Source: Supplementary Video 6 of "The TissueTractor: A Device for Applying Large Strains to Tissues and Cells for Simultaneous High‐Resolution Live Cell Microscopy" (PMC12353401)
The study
The authors build a microscope-stage device that stretches living tissues and cells along one axis on an elastic silicone (PDMS) sheet while they are imaged at high resolution. They try it on Xenopus embryo explants, human endothelial cells and mouse heart muscle cells.

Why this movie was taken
It is part of testing the device on cultured cells. Cardiomyocytes from 2-day-old Swiss Webster mice were grown on collagen I-coated PDMS, then stretched; the movie was recorded after stretching. The amount of stretch and its direction in the frame are not stated for this movie. Magenta: plasma membrane (CellMask dye); cyan: nuclei (Hoechst 33342). A red outlined arrow marks a place the authors want viewers to watch. Single panel, spinning disk confocal, 63x oil objective, one frame every 15 s for 10 min; the clock shows min:sec. Scale bar 20 µm.

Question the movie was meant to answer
What do the membranes, nuclei and cells as a whole do in the minutes after the cardiomyocytes have been stretched, including at the arrow?

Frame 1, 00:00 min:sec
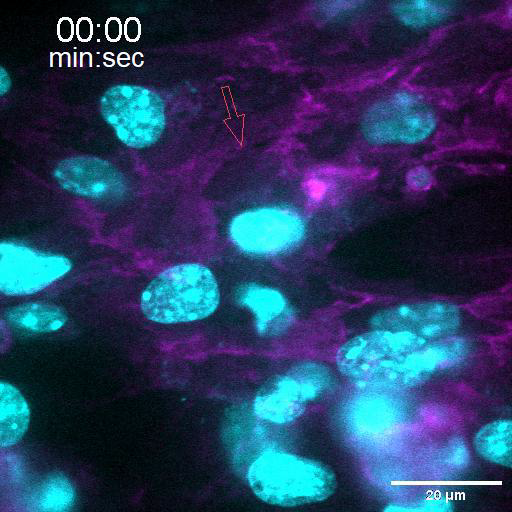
These are heart muscle cells from newborn mice, which normally contract through sarcomeres anchored by integrins to the collagen beneath and by cadherin junctions to their neighbours. Known linkages from the cytoskeleton to the nuclear envelope mean that stretching the sheet should load the membrane, the junctions and the nucleus together. The movie asks whether the cells then hold, relax, retract or tear.

At this first post-stretch time point the cells still form a connected but uneven layer. CellMask marks thin membrane sheets and ragged strands running between cells, probably overlapping edges and contact zones. The large unstained areas could be bare substrate or cell interiors that exclude the dye. Overlapping nuclei show that cells are stacked in places, and some are probably fibroblasts, common in such cultures.

Many nuclei are smooth ovals with the bright Hoechst spots of mouse pericentromeric heterochromatin, so their envelopes and chromatin look intact. A few are uniformly intense, and one below the central nucleus is sharply notched; these may be condensed, dying cells, or nuclei squeezed by neighbours. Without a pre-stretch frame, neither shape can be blamed on the strain. The arrow points to the membrane bordering a weakly stained, lens-shaped sheet beside the central bright nucleus. The sheet itself is unbroken, but a short dark slit, about 2 µm long, lies along its border just beyond the arrow tip. It could be a small space between two cells or a thin, weak spot.

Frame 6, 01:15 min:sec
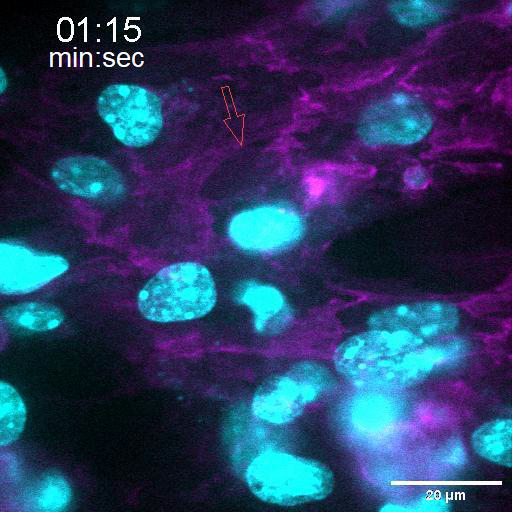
The layer as a whole holds its stretched shape over these 75 seconds, with no recoil or tearing, but two of its nuclei are already moving as if the cells around them contract. The central bright nucleus and the pale nucleus to its right draw together by 0.4–0.7 µm, about 2% of their spacing, at 00:15 and 00:45 and part again at 00:30 and 01:00. Two quiet nuclei on the left keep their spacing to within about 0.1 µm, so this is local. A reversing approach of two nuclei along the line between them fits a beating cardiomyocyte, or a coupled pair, caught at different phases. That is probable rather than shown, because 15-second sampling is too slow to follow beats.

Most other nuclei shift together by about half a micrometre in one direction, most likely settling of the sheet or stage. Chromatin spots and nuclear outlines persist, and the notched nucleus keeps its notch, so that shape is stable on this timescale rather than an ongoing collapse or a quickly relaxing dent.

At the arrow, the border of the weakly stained sheet stays where it was once the shared drift is allowed for, and the sheet inside remains continuous. The short dark slit beside it is still there. The border therefore carries whatever load it bears without visible yielding.

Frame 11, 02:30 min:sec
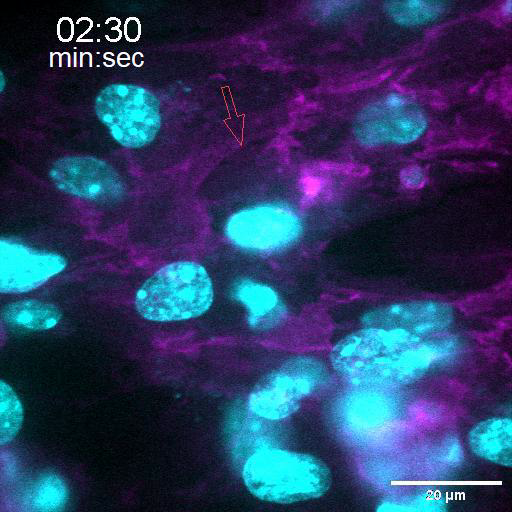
The layer stays connected, and the reversible movement now involves two sets of cells that switch independently. At 01:30 the upper nucleus of the overlapping stack slides roughly 0.9 µm toward the centre, mostly undone relative to its neighbour by 01:45, and the two-nucleus cluster below changes outline with it. The bright central and pale right-hand nuclei do the opposite: they stand apart at 01:30, close up by about 1 µm at 01:45, and part again at 02:00. By 02:15–02:30 both sets are displaced at once, and the pale nucleus looks more indented.

Slow relaxation of the silicone would move neighbours together and would not reverse, and a wandering focus should affect both sets at the same moments. Two groups of cardiomyocytes beating out of step and sampled at random phases therefore fit best, though the beats themselves are not resolved. The strand below the notched nucleus kinks at 01:45 and again at 02:15–02:30, so it may be pulled by both groups.

Quiet nuclei away from these cells drift together by only 0.3–0.5 µm. At the arrow, the border of the weakly stained sheet remains in place and the sheet stays continuous, so the activity next to it has not visibly opened it. The notched nucleus and chromatin spots persist.

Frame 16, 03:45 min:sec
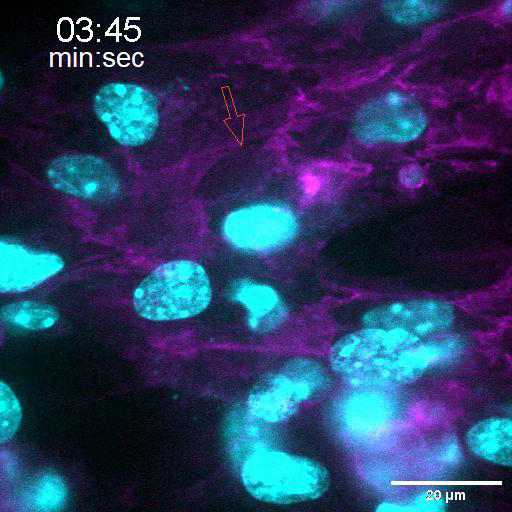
Both sets of active cells return to their extended positions, so the approach seen at 02:30 was not sustained shortening. The stacked cells are back by 02:45, and the bright and pale nuclei are about 1 µm farther apart by 03:00. The pale nucleus rounds out again at the same time, so its indentation was temporary and fits brief loading by the cell around it.

From 03:00 to 03:45 neither set is caught clearly displaced again. The cells may have paused, or the 15-second samples may simply have fallen between beats; the movie cannot tell these apart. The strand below the notched nucleus is straight by 02:45, bows slightly by 03:30 and is straight at 03:45, so it does not follow the nuclei strictly and may be loaded by other cells as well.

The quiet nuclei continue the shared drift by 0.3–0.6 µm. At the arrow, the lens-shaped border travels with its neighbours without widening, and the sheet inside stays continuous. The notched nucleus keeps its form.

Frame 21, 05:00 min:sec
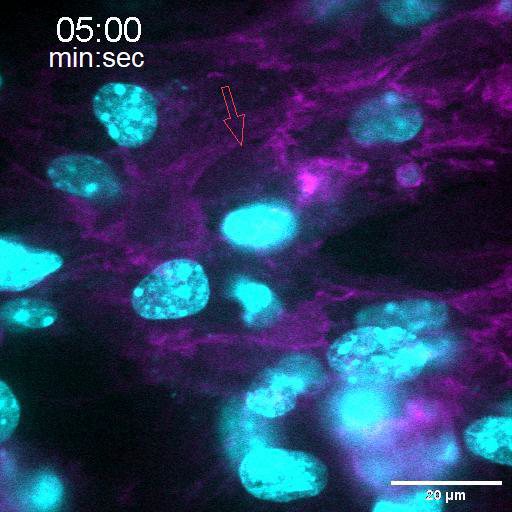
Two sets of cells probably are contracting again while the layer as a whole holds its stretch. At 04:30 the upper nucleus of the overlapping stack slides about 0.6 µm toward the centre across its almost stationary neighbour, returns by 04:45, and slides again by 05:00. The bright and pale nuclei draw together by about 0.8 µm at 04:30 but stay close at 04:45, when the stack has gone back. The strand below the notched nucleus is straight at 04:45 and has lost its line by 05:00.

Stage drift cannot move two touching nuclei differently, creep would not reverse, and one change of focus could not return the stack while leaving the other pair displaced. Intermittently sampled beating fits best, with one stacked cell shortening and dragging its nucleus, and a second group keeping its own rhythm. Neonatal mouse heart cells commonly beat spontaneously by two days in culture (PMC11625229). The pale nucleus is dented along its lower edge as the pair closes, again as if squeezed by the cell around it.

The left nuclei move 0.3 µm or less, so the activity is local. At the arrow, the border and the sheet beside it are unchanged, without a break or lasting widening.

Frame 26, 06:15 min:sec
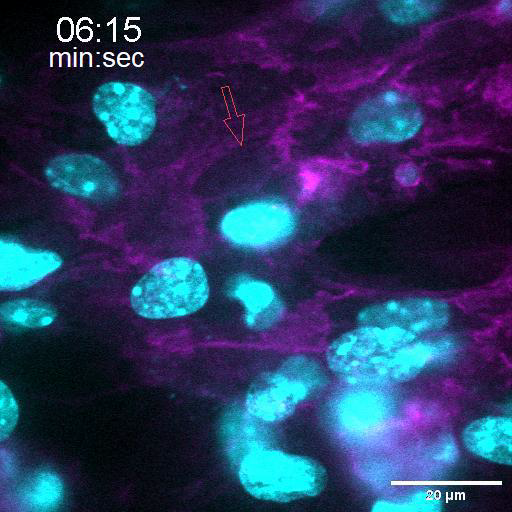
The layer still holds its stretch, while the two active sets keep switching between repeatable positions and at times show opposite states. At 05:15 the stacked cells remain displaced, but the bright and pale nuclei have moved apart by almost 1 µm. At 06:15 it is the other way round: the upper stacked nucleus has returned, while the bright and pale nuclei are still drawn together. In between, the upper nucleus returns at 05:45, slides about 0.9 µm toward the centre at 06:00 and goes back by 06:15, while its neighbour shifts by only 0.1–0.2 µm.

These cells are therefore not contracting as one coupled sheet, at least at the sampled moments. The two-nucleus cluster changes its outline and chromatin texture with the stack. Changed texture means a different depth is being sectioned, and contraction probably lifts these cells through focus. The pale nucleus keeps a shallow lower dent at 06:15, in step with its own contracted pair.

The strand below the notched nucleus flips almost every frame, straight at 05:15, 05:45 and 06:15 and bowed at 05:30 and 06:00. Quiet nuclei share a drift of about 0.2–0.4 µm. At the arrow, the arched border persists and the sheet inside it is still continuous.

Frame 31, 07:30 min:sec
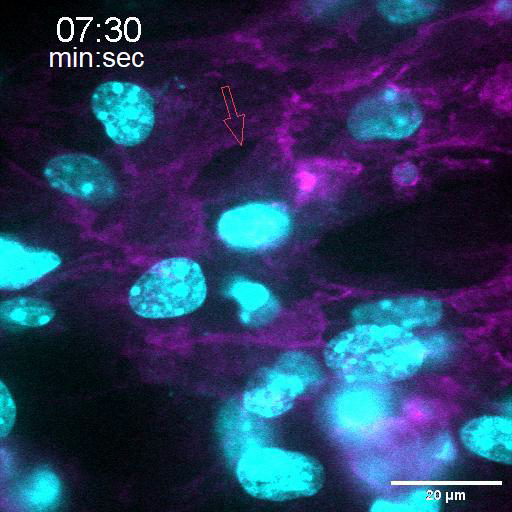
The thin cell sheet at the arrow tears away from its membrane border, and most of the opening happens within half a minute. A faint dark line appears along the border at 06:30 and is a distinct slit, about 3 µm long and 1 µm wide, at 06:45. By 07:00 it runs about 10 µm along the border, reaching the dark slit present beside the arrow tip since the start. It is then as weakly stained as the large unstained areas elsewhere.

The upper border stays in place while the free edge of the weakly stained sheet retreats toward the central bright nucleus, by nearly 2 µm between 06:45 and 07:00 and by only about 0.9 µm in the next 30 seconds. A fast start that slows is what a sheet under tension does when an attachment gives way. Nearby membranes stay sharp, so a simple focus change is unlikely, though local thinning cannot be excluded.

Both active sets are sampled in their extended positions at 06:30 and 06:45 and do not show strong displacement until 07:15. A contraction pulling on a weak contact could still have started the tear between samples; residual stretch is the other candidate. Elsewhere the layer holds.

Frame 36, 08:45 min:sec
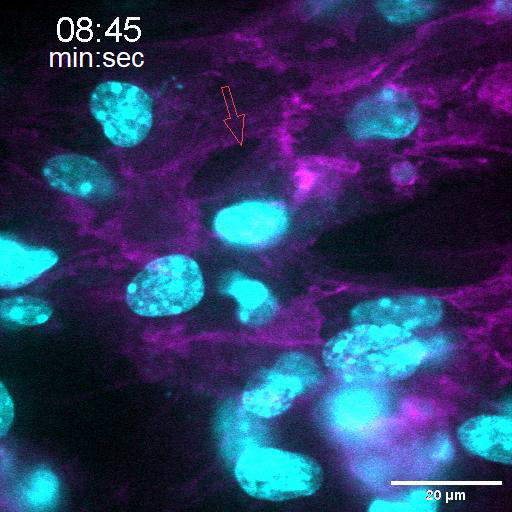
The gap at the arrow keeps opening, but far more slowly than when it first tore, and the rest of the layer stays joined. It lengthens from about 11 to 13 µm and its area grows from roughly 32 to 45 µm², without another sudden jump. The free edge of the thin sheet retreats a further 0.7 µm or so toward the bright nucleus. The left end of the border also slides outward by about 0.7 µm beyond the shared drift, having kept its place before the tear. The sheet had probably been pulling that end inward, so losing it lets the neighbouring membrane draw back. The upper border hardly moves.

The gap stays open through several switches of the beating cells. The stacked cells are displaced at 08:00–08:15 and back by 08:30, and the bright and pale nuclei close up at 07:45–08:00 and part again by 08:15. It is therefore not one phase of a beat, and the cell with the bright nucleus beside it keeps moving as before.

The gap's blurred inner side leaves open a slope in cell height, so complete detachment is not shown. The notch and chromatin spots persist, so the damage remains local.

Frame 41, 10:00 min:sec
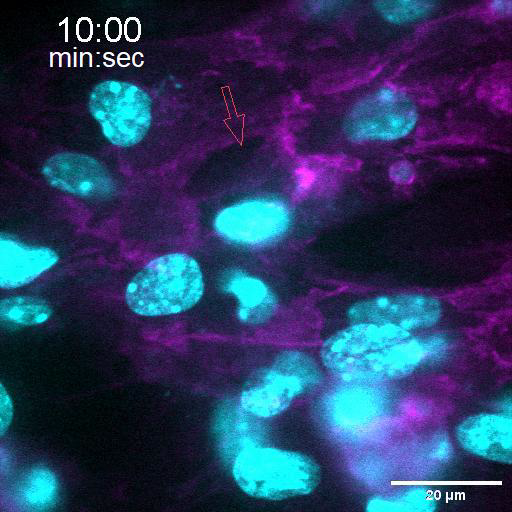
The opening at the arrow is close to mechanical balance. Its smooth arched border persists, and over these 75 seconds it enlarges by about a tenth at most, with the free edge of the sheet creeping a few tenths of a micrometre farther. The gap has lasted more than three minutes without resealing, so the sheet edge probably withdrew until local tension was matched by the remaining adhesions. Holes torn in a single plasma membrane are usually resealed within 10–30 s (PMC9970828). A gap this lasting, beside a cell that still moves, fits a torn or detached thin edge better than an open wound in that cell. Its inner side is still diffuse, so a sloping cell surface, rather than bare substrate, remains possible.

The reversible activity continues in both sets. The upper stacked nucleus slides about 0.7 µm toward the centre at 09:30, stays through 09:45, and goes most of the way back by 10:00, while its neighbour shifts much less. The bright and pale nuclei draw together at 09:30 and stay close to 10:00. The gap does not close and reopen with either movement, which separates it from the presumed beating. The groove-like line in the neighbour's chromatin could be a fold or a different optical section.

Over ten minutes, most nuclei kept their form and the layer largely held, with one local opening rather than widespread tearing.

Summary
In heart muscle cells, membrane, junctions, cytoskeleton and nucleus are mechanically linked, so stretching the silicone should load them together. The layer mostly stayed joined, without widespread tearing, and most nuclei kept smooth outlines and bright Hoechst-stained chromatin spots.

Three behaviours were superimposed. Nuclei drifted together by about 2–3.5 µm over ten minutes, largely settling of sheet or stage. From the first frames, two sets of cells moved reversibly. The central bright nucleus and the pale nucleus to its right drew together and apart by 0.4–1 µm throughout. From 01:30, the stacked nuclei, the cluster below and the notched nucleus switched on a different schedule, with one nucleus sliding 0.6–0.9 µm while its neighbour moved far less. Both are probably intermittently sampled beating.

At the arrow, a thin, weakly stained sheet tore from its membrane border. A faint line at 06:30 became a 3 µm slit at 06:45 and a 10 µm gap at 07:00, then widened ever more slowly to about 13 µm and 45–50 µm² from 08:45 to 10:00. The upper border stayed in place; the sheet's free edge retreated about 4 µm toward the bright nucleus, almost half of it within 15 s, and the border's left end later slid out by about 1.5 µm. This fast, slowing recoil suggests the sheet had been under tension.

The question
The movie answers this largely. After stretch, the cells mostly hold together, most nuclei keep their form, some cells keep moving reversibly, and one local opening develops late at the arrow. Comparing 06:15, 06:45, 07:00 and 10:00 shows that opening clearly; 00:00 and 10:00 show the preserved nuclei and layer. The authors' legend calls the arrowed place a membrane rupture and says that the cells continued to beat, which fits.

The cause of the rupture remains open. No pre-stretch or unstretched control is shown, and neither stretch size nor direction is stated. A single optical plane cannot fully separate a detached edge from a sloping or thinned cell. Sampling every 15 seconds cannot give a beat rate or show whether a contraction started the tear. The movie therefore shows what followed stretching, but not that stretching caused it.

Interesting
The two sets of cells switch independently: the bright and pale nuclei move almost in step with each other but not with the stacked cells, and the sets are in opposite states at 01:30, 01:45, 05:15 and 06:15. One wandering focus cannot explain this. It suggests that electrical or mechanical coupling between the groups is weak, perhaps because of non-muscle cells between them or because of the stretch. I am fairly confident of the independence, less of its cause. Fast calcium imaging before and after stretch, with and without blebbistatin, would test it.

The tear began along a border that already carried a short dark slit at 00:00, and by 07:00 the gap had reached that slit. The slit may mark a weak attachment where the sheet later failed, but it did not visibly grow beforehand; confidence is low. Imaging junction and adhesion markers in z-stacks during stretch would show what gives way.

The layer may compact slightly: spacing between nuclei shortens by roughly 1% in both directions. A sheet relaxing from one-axis stretch should shorten along that axis and widen across it, so cell tension is a possible cause; confidence is low to moderate. Beads in the sheet and actomyosin inhibition would separate them.

The notched nucleus has a very bright part beside a dim lobe, and both persist for ten minutes. It could be condensed chromatin in a dying cell, two overlapping nuclei, or a nucleus squeezed by neighbours. I am confident of its stability but not its identity. Lamin staining, caspase-3 reporters and pre-stretch z-stacks would distinguish these.

